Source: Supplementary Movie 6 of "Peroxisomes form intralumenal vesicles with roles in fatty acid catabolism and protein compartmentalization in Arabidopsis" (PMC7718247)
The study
The authors use fluorescent reporters for the peroxisome membrane and the peroxisome lumen to examine the structure and dynamics of peroxisomes in living Arabidopsis thaliana plants by confocal microscopy.

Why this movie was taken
It follows individual peroxisomes over hours in epidermal cells of a cotyledon, removed from a 4-day-old light-grown seedling and kept under a slab of agar. No mutation or drug treatment is stated. Green is mNeonGreen fused to the PEX26 membrane-targeting sequence (peroxisome membrane reporter); magenta is mRuby3-PTS1 (peroxisome lumen reporter); strong overlap looks white. Each frame is a projection of a spinning disk confocal z-stack (100x objective), one every 15 min, so objects at different depths can overlap. The printed clock (hours:minutes) runs from 00:00 to 08:30, although the supplement's description says 20 h. Single panel; the white box only marks the region used in a figure and is not a magnified inset. Scale bar 10 µm.

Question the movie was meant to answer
Do the size of individual peroxisomes and the distribution of the two reporters in them change over hours, and if so, how?

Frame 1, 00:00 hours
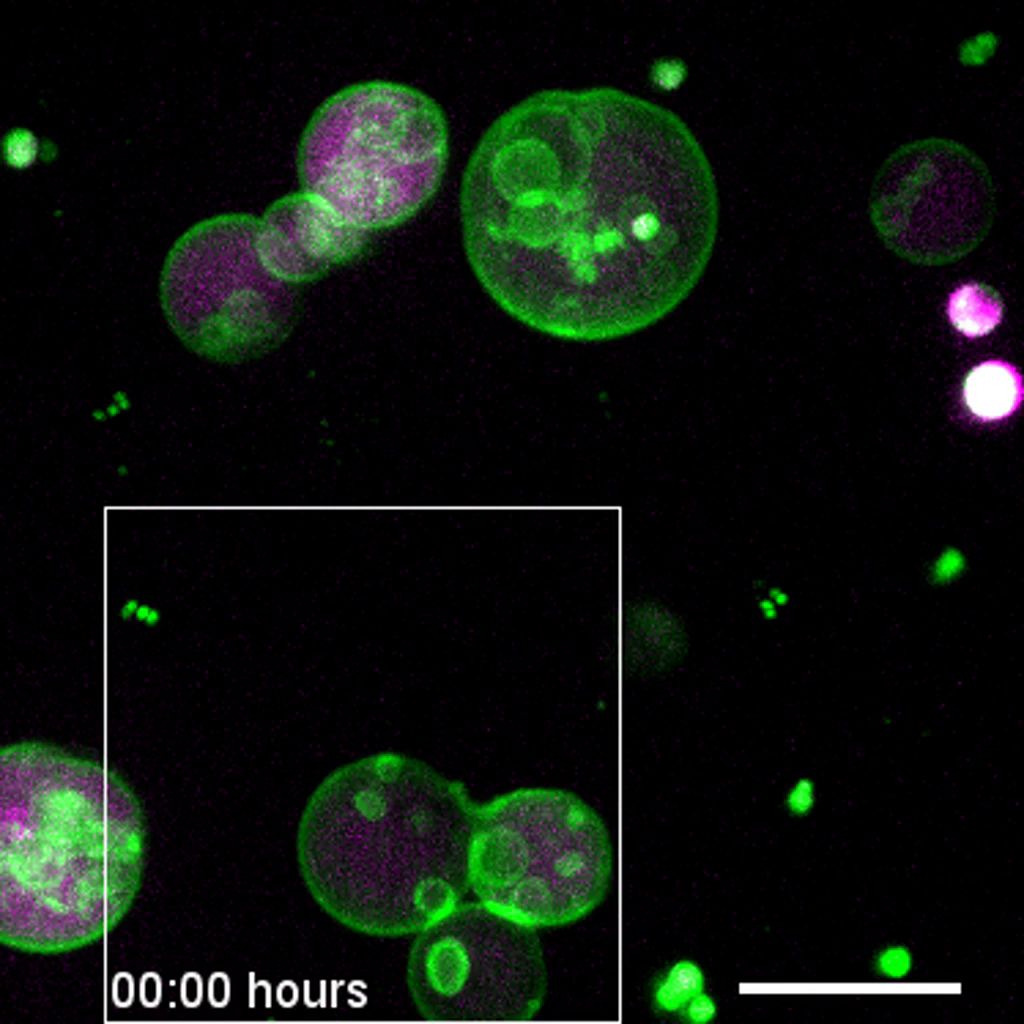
These are peroxisomes in the epidermis of a young cotyledon, where they break down fatty acids from stored oil by β-oxidation while the seedling becomes photosynthetic. A single membrane bounds each one. From other work, PEX5 carries PTS1 proteins, folded, from the cytosol into the lumen, while tail-anchored membrane proteins such as PEX26 are inserted separately. The mNeonGreen reporter therefore marks peroxisomal membrane and mRuby3-PTS1 marks imported lumenal protein; following both for hours tests whether an organelle keeps its size and internal organisation.

At the start, the population is very uneven. The largest peroxisome is about 11 µm across and several others are 6–8 µm, far above the roughly 1 µm typical of plant leaves. They are not simple sacs: membrane reporter forms the outer rim and also rings and clumps within it, suggesting internal vesicles, although in a projection some could lie above or below. Lumenal reporter is faint in the largest body, stronger in some mid-sized ones, and intense in two compact bodies of 2–3 µm, so its concentration does not simply follow size. Some peroxisomes touch, but one frame cannot show fusion or division. Tiny clustered puncta carry membrane reporter without detectable lumenal signal; their identity is uncertain.

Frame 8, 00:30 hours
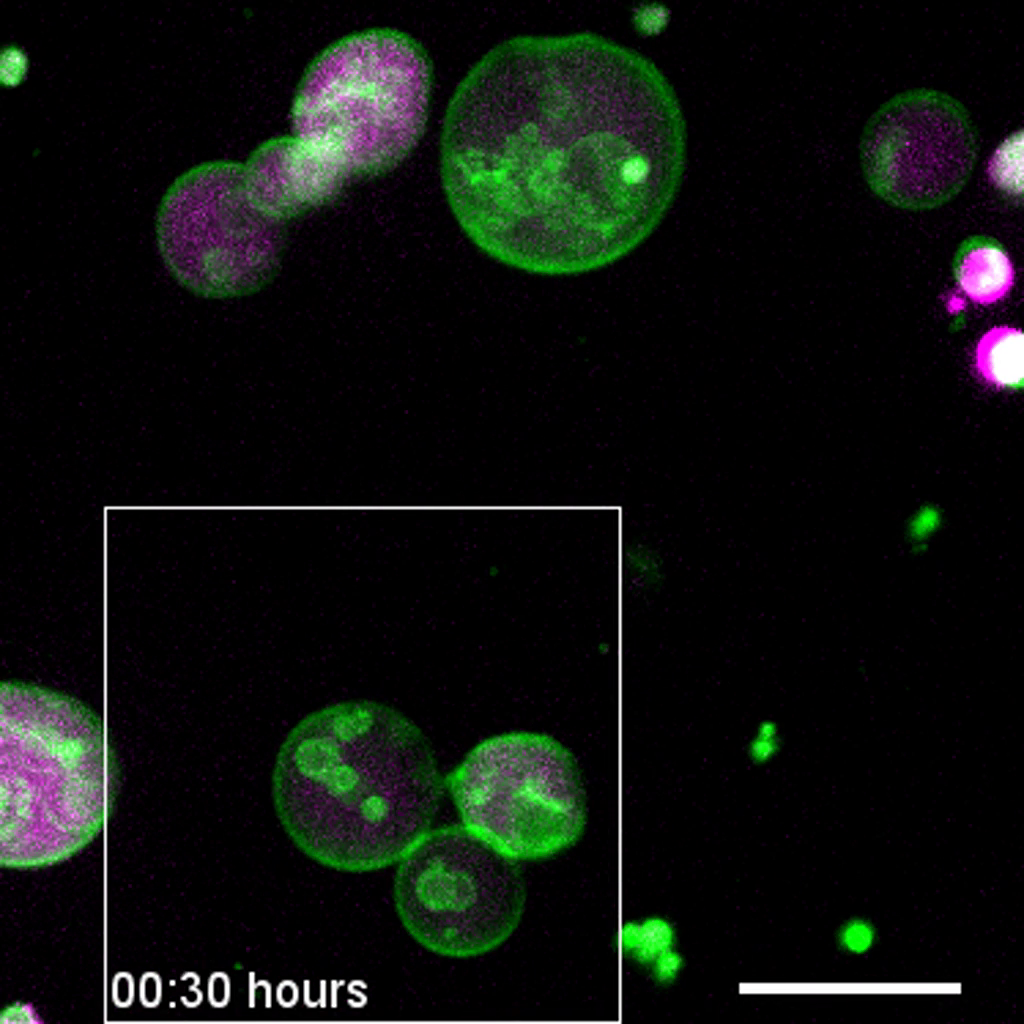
The peroxisomes keep reorganising their interiors while their outer membranes stay intact. In the largest one, the separate rings and clumps give way to a broad round compartment within 15 minutes, then to a spread cluster beside another ring. In the touching trio, vesicles regroup within each body, and four or more now lie in a chain in the left one. Because these structures repeatedly change place while staying within the outer rim, they are more likely to be inside the peroxisome, as mobile vesicles; vesicle fusion or budding cannot be followed at this interval.

The trio and the three-body chain hold their contacts without merging, so contact alone has not led to fusion. Most large peroxisomes measure about 5–10% narrower, possibly early shrinkage, though a focus shift could contribute.

In the compact, lumen-rich bodies, the two reporters now form offset crescents, which may be real segregation or movement between the two exposures. Several punctate clusters have vanished, probably by moving away or out of the imaged depth.

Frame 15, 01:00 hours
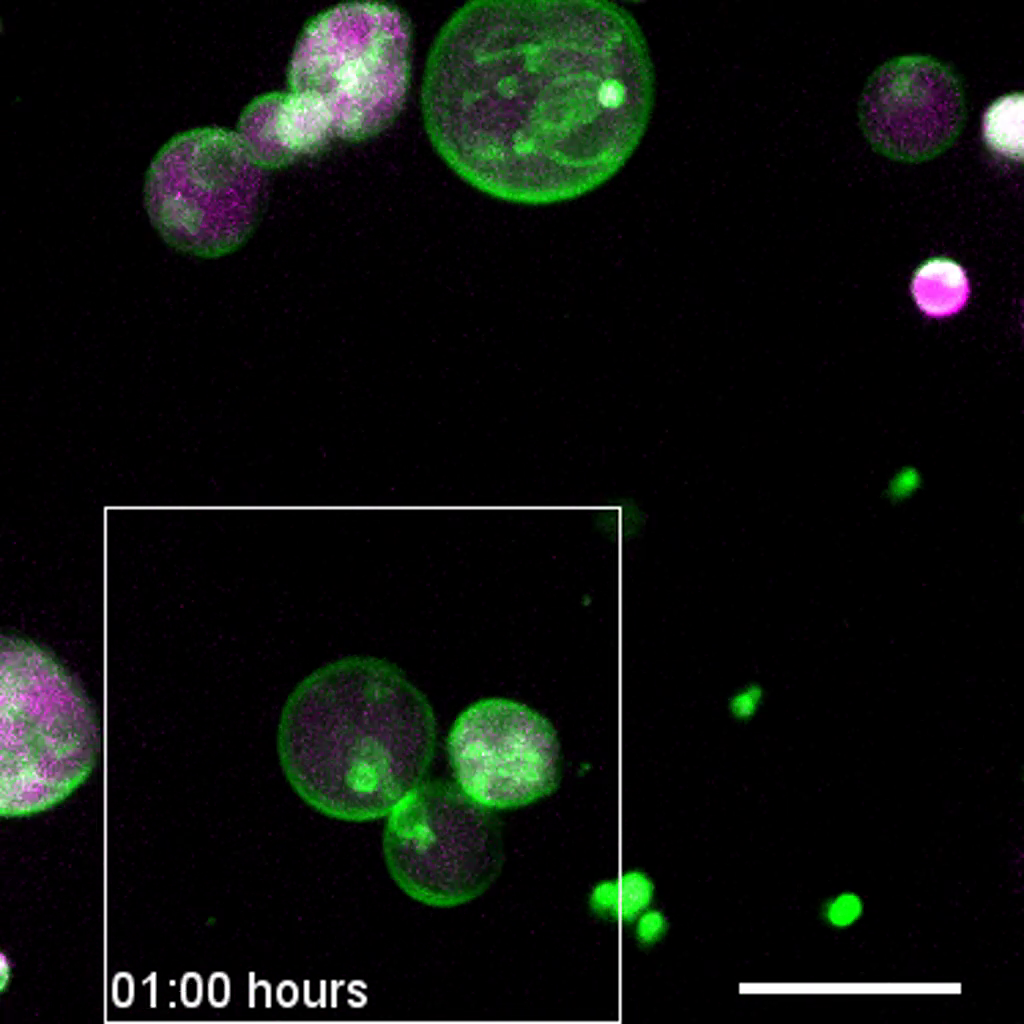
The peroxisomes are still losing size, and it is now harder to blame focus: within half an hour most of the larger outlines narrow by another 5–10%, with clear rims. The right-hand member of the trio shrinks most, from about 6 to 5 µm, and both reporters look denser inside it. Loss of lumenal volume with proteins retained would do this, though more membrane packed into a smaller projection could contribute.

The left trio member's chain of vesicles becomes a few scattered ones at 00:45, then one compact cluster or nested ring. Fusion, nesting or overlap in depth could explain that. The largest peroxisome remodels its clump into elongated, curved membranes, while one bright inclusion keeps its place.

The left and right trio members have separated; each still touches the lower one, so contact is reversible. In the lumen-rich body still in view, the reporter outlines now coincide, so the earlier offset was probably mostly movement between exposures. Overlap nevertheless remains concentrated on one side.

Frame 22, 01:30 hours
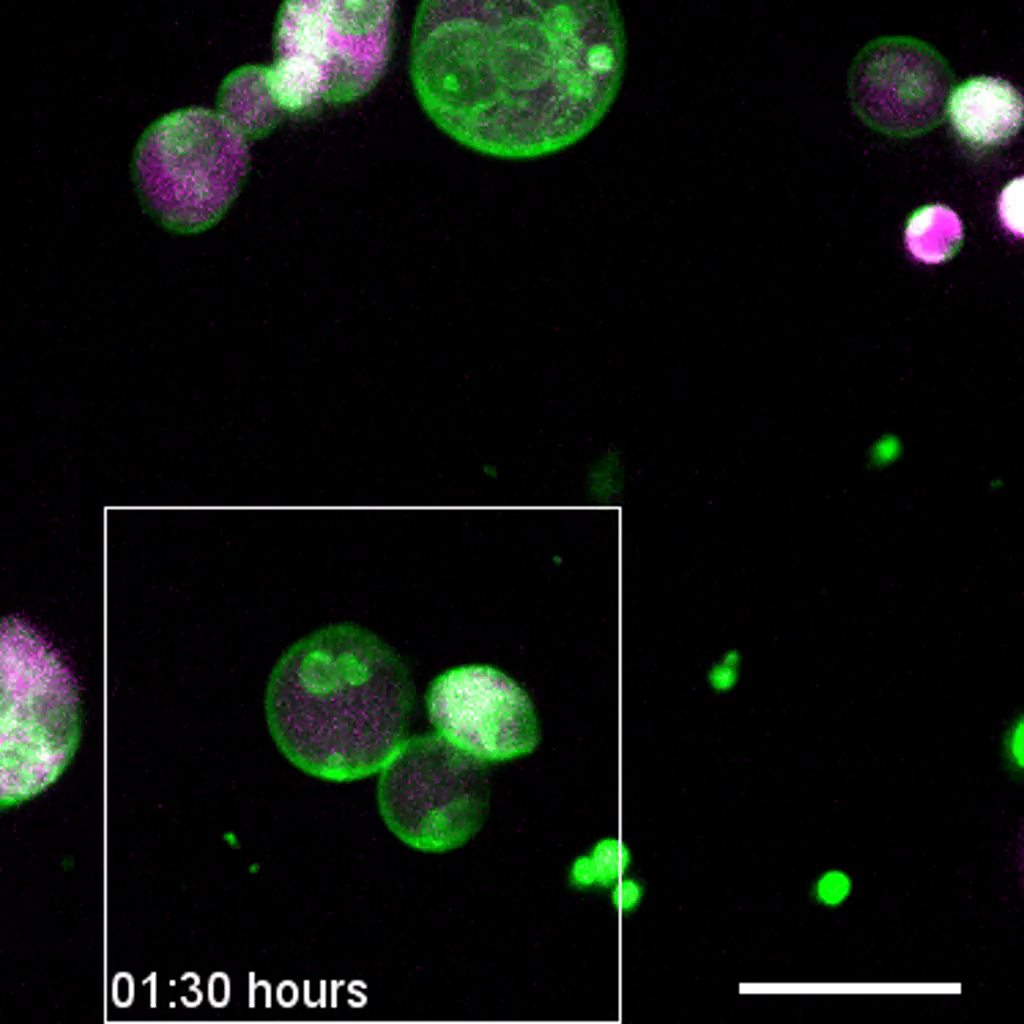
The larger peroxisomes are still shrinking: the biggest and the left and lower trio members narrow by another 6–7%, whereas the compact, lumen-rich body stays near 2.6 µm. A simple focus change explains this selectivity less well than volume loss, though the compact body's intense signal could hide a small change. The right trio member becomes oval with a blunt point, as expected if volume falls faster than surface area, although pressure from neighbours could also deform it.

The compact cluster in the left trio member separates into three rings at 01:15, then regroups at the opposite side. Clustering or overlap therefore now explains the 01:00 view better than fusion. In the largest peroxisome, elongated membranes give way to broad, rounded compartments while the bright inclusion persists.

The compact body's overlap patch changes sides, suggesting a mobile membrane-rich region or rotation of the whole organelle. Another lumen-rich body now touches a dim peroxisome, yet their lumenal signals remain distinct, so there is no sign of content mixing.

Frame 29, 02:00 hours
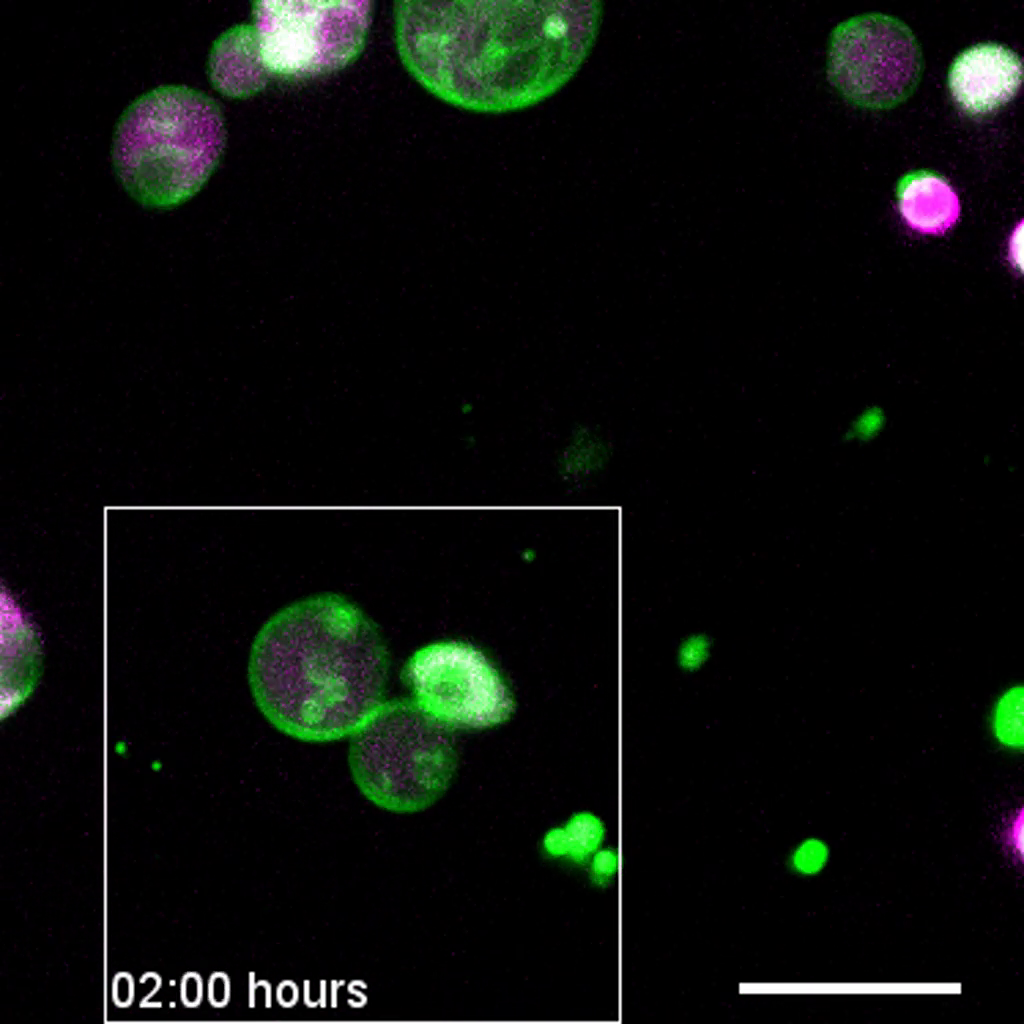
The peroxisomes keep shuffling their internal membranes, and some now show that these membranes divide the lumen. In the oval member of the three-body chain, a broad round region holds little lumenal reporter behind a membrane-rich border, and it shifts from one side to the other between 01:45 and 02:00. A gap that survives projection suggests real exclusion, probably because vesicles pinched in from the outer membrane would enclose cytosol rather than imported PTS1 protein. The pointed right trio member likewise develops a ring, with denser signal around it.

In the left trio member, the paired rings scatter into about six by 01:45, then gather as a short chain plus a clump at the rim. Shrinkage continues more slowly there, by about 4–5% in width, while the compact lumen-rich body does not shrink. Its membrane-rich cap moves again.

Two contacts break. The oval member pulls clear of the chain by 02:00, and the dim peroxisome has separated from its lumen-rich neighbour with their contents still distinct, so neither contact led to fusion or visible mixing.

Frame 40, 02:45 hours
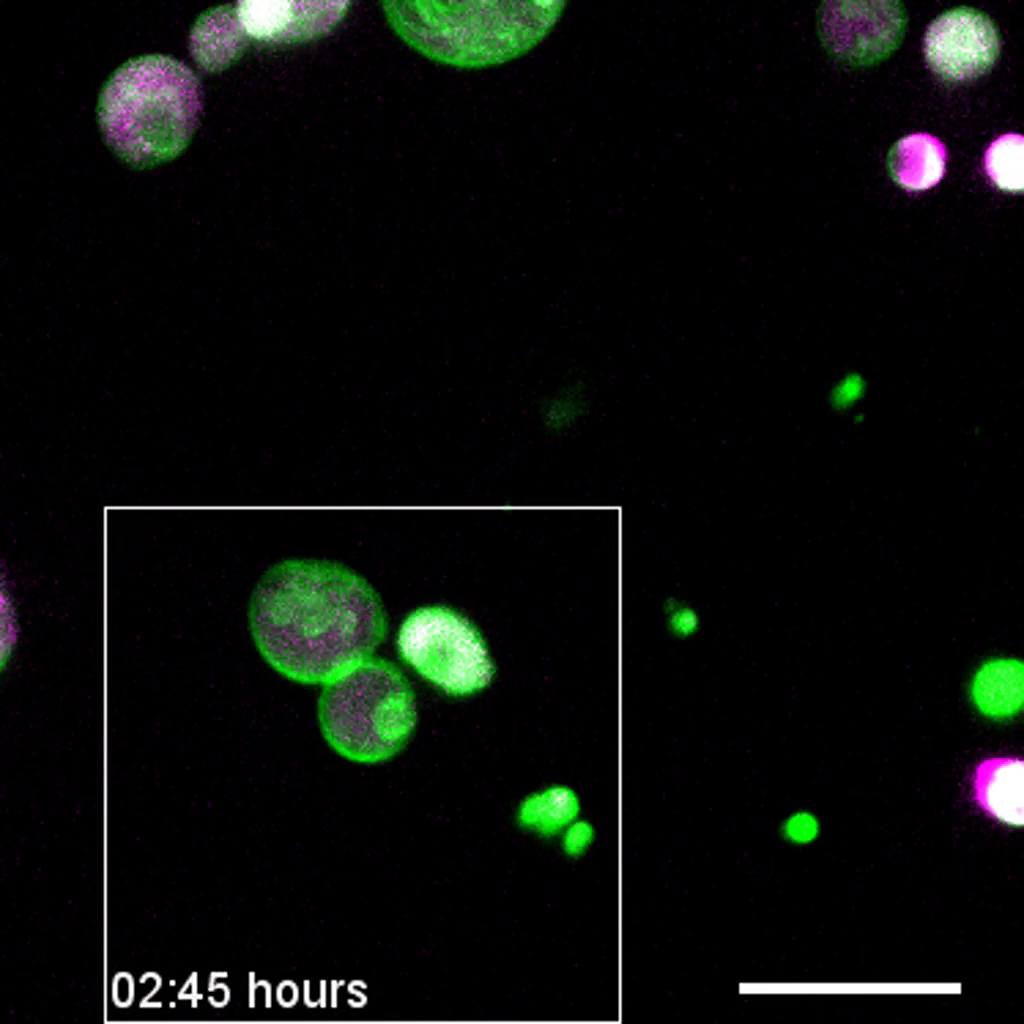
The peroxisomes continue to lose volume unequally, and one now visibly deforms. The left trio member keeps its width but flattens from about 6.7 to 5.6 µm in height, mostly after 02:30; the lower trio member and the oval chain member narrow by about 7–10%. The compact lumen-rich bodies hardly change. Falling volume under a lagging membrane area would probably leave such slack, although neighbouring structures could also be pressing.

Within the lower trio member, scattered vesicles gather into one rounded, membrane-rich compartment with little lumenal reporter. It swings from one side to the other between 02:30 and 02:45, so it moves freely. Its vesicles may have fused or just clustered. The oval chain member's poorly filled region also keeps moving.

The right trio member loses its point and its contact with the lower one. The left–lower contact stays bright, as two apposed membranes would, without merging.

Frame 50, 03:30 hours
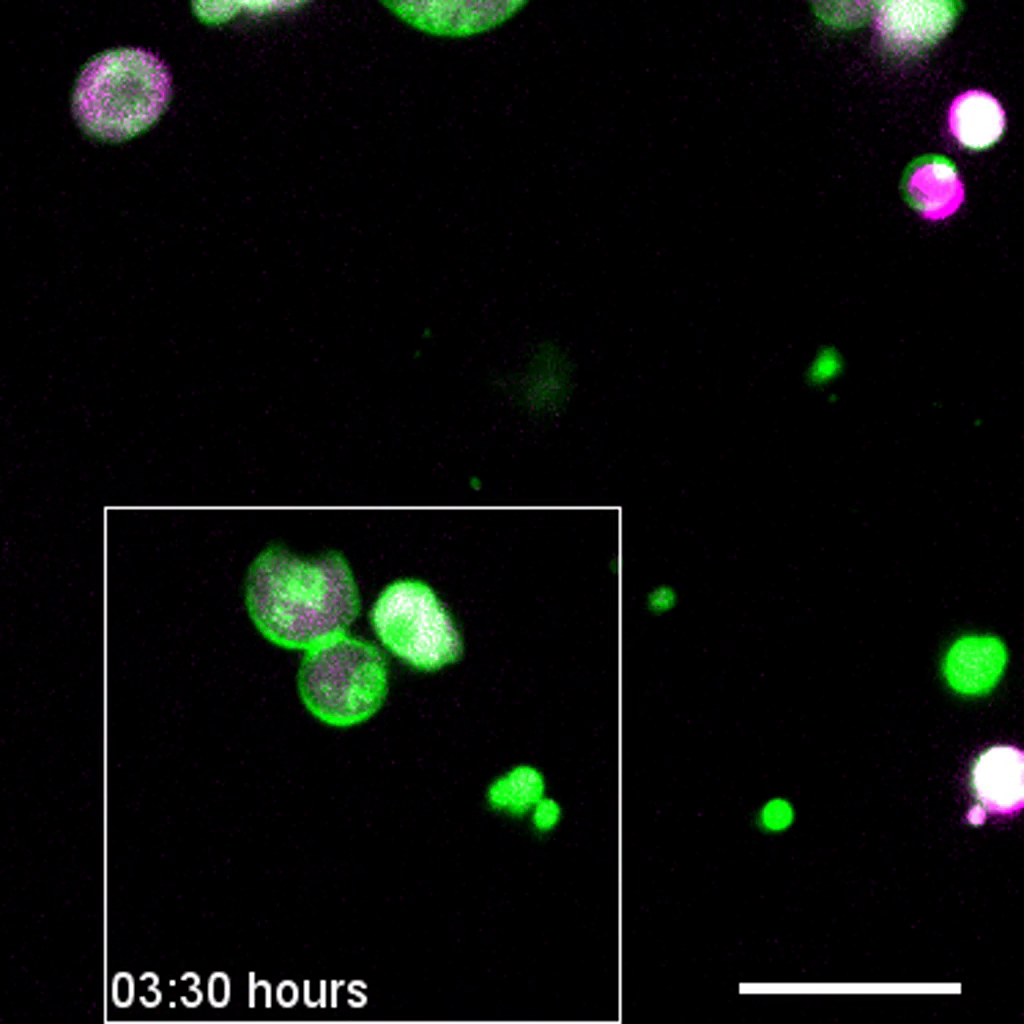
The left trio member now shrinks faster, and its membrane buckles inward. It narrows from about 6.2 to 5.2 µm, while the free side flattens by 03:00, notches by 03:15 and stays notched at 03:30. Surplus membrane around a falling volume would probably fold like this, and pinching off such folds could make internal vesicles; no pinching is visible. An unlabelled neighbour, such as an oil body, could instead be pressing in. Internal membranes regroup from scattered patches into a dense clump beneath the notch.

In the lower trio member, the rounded compartment crosses toward the contact site by 03:15, then gives way to several small pieces on the opposite side at 03:30. Clustered vesicles now explain it better than fusion. Its contact with the left body persists without merging.

The oval chain member becomes rounder and smaller. The compact, lumen-rich bodies barely change size, though one again shows its membrane-rich cap offset from the lumenal signal; real segregation and movement between exposures both remain possible.

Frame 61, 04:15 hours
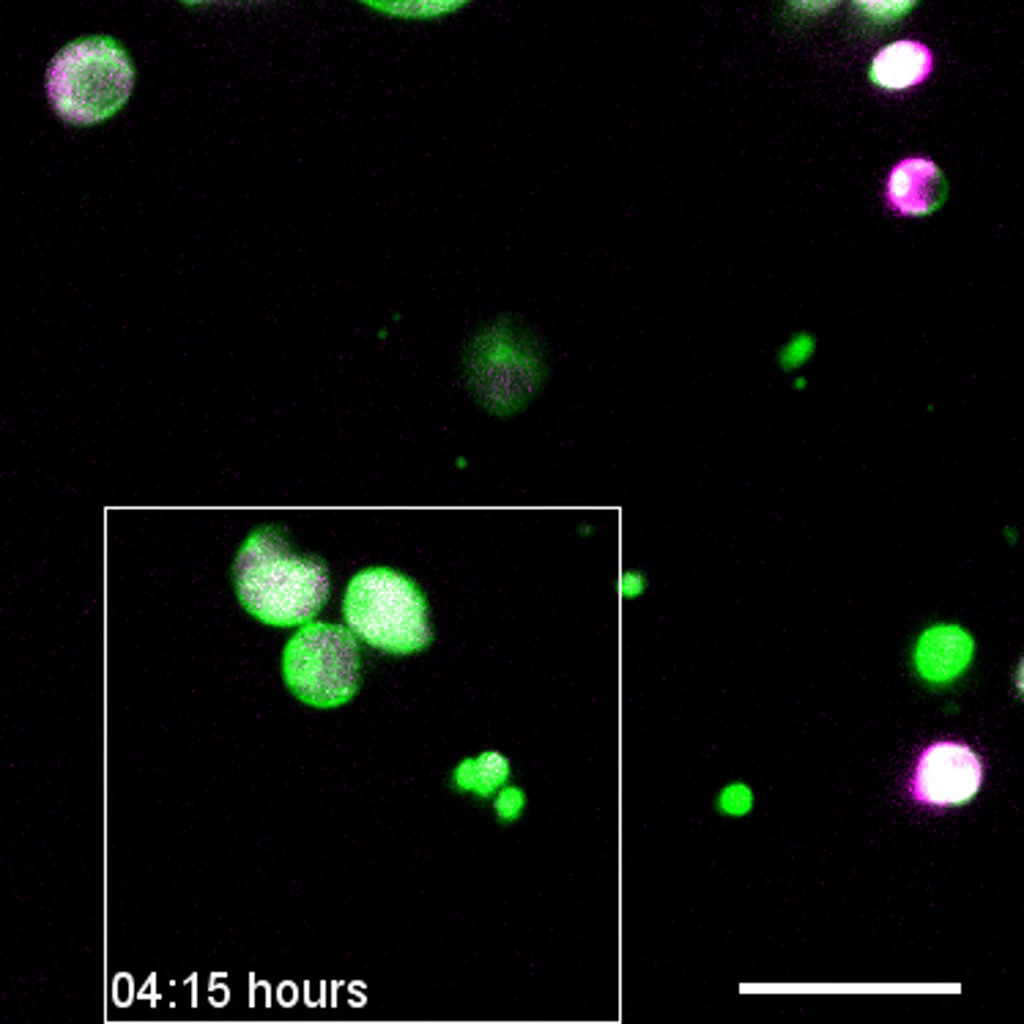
The trio is still losing lumenal volume unequally, and its contents are becoming denser. The left member narrows from about 5.2 to 4.4 µm and the lower one from about 4.1 to 3.5 µm, while the right one, already dense, stays near 4 µm. Since the start, the trio's projected area has more than halved, from about 100 to 45 µm², yet its summed membrane signal is about a tenth higher and its summed lumenal signal about half higher. Protein and membrane are therefore probably kept while water and small solutes leave, and import may still be adding lumenal protein; projection makes these sums approximate. The left member's notch has persisted for an hour and now sets off a dim lobe from a dense body, so this is a lasting deformation. No piece detaches.

The bright left–lower contact weakens, and the lower member again touches the right one without merging.

In one compact body, the lumen-poor pocket glimpsed at 02:45–03:00 is clear again, crossing from the middle at 04:00 to one side at 04:15 within the membrane outline, which favours real segregation over movement between exposures. A tiny lumen-labelled satellite beside another compact body shifts around it, then is no longer distinct; fusion or overlap could explain that. One body of the three-part cluster, which already carried faint lumenal reporter, shows it more strongly.

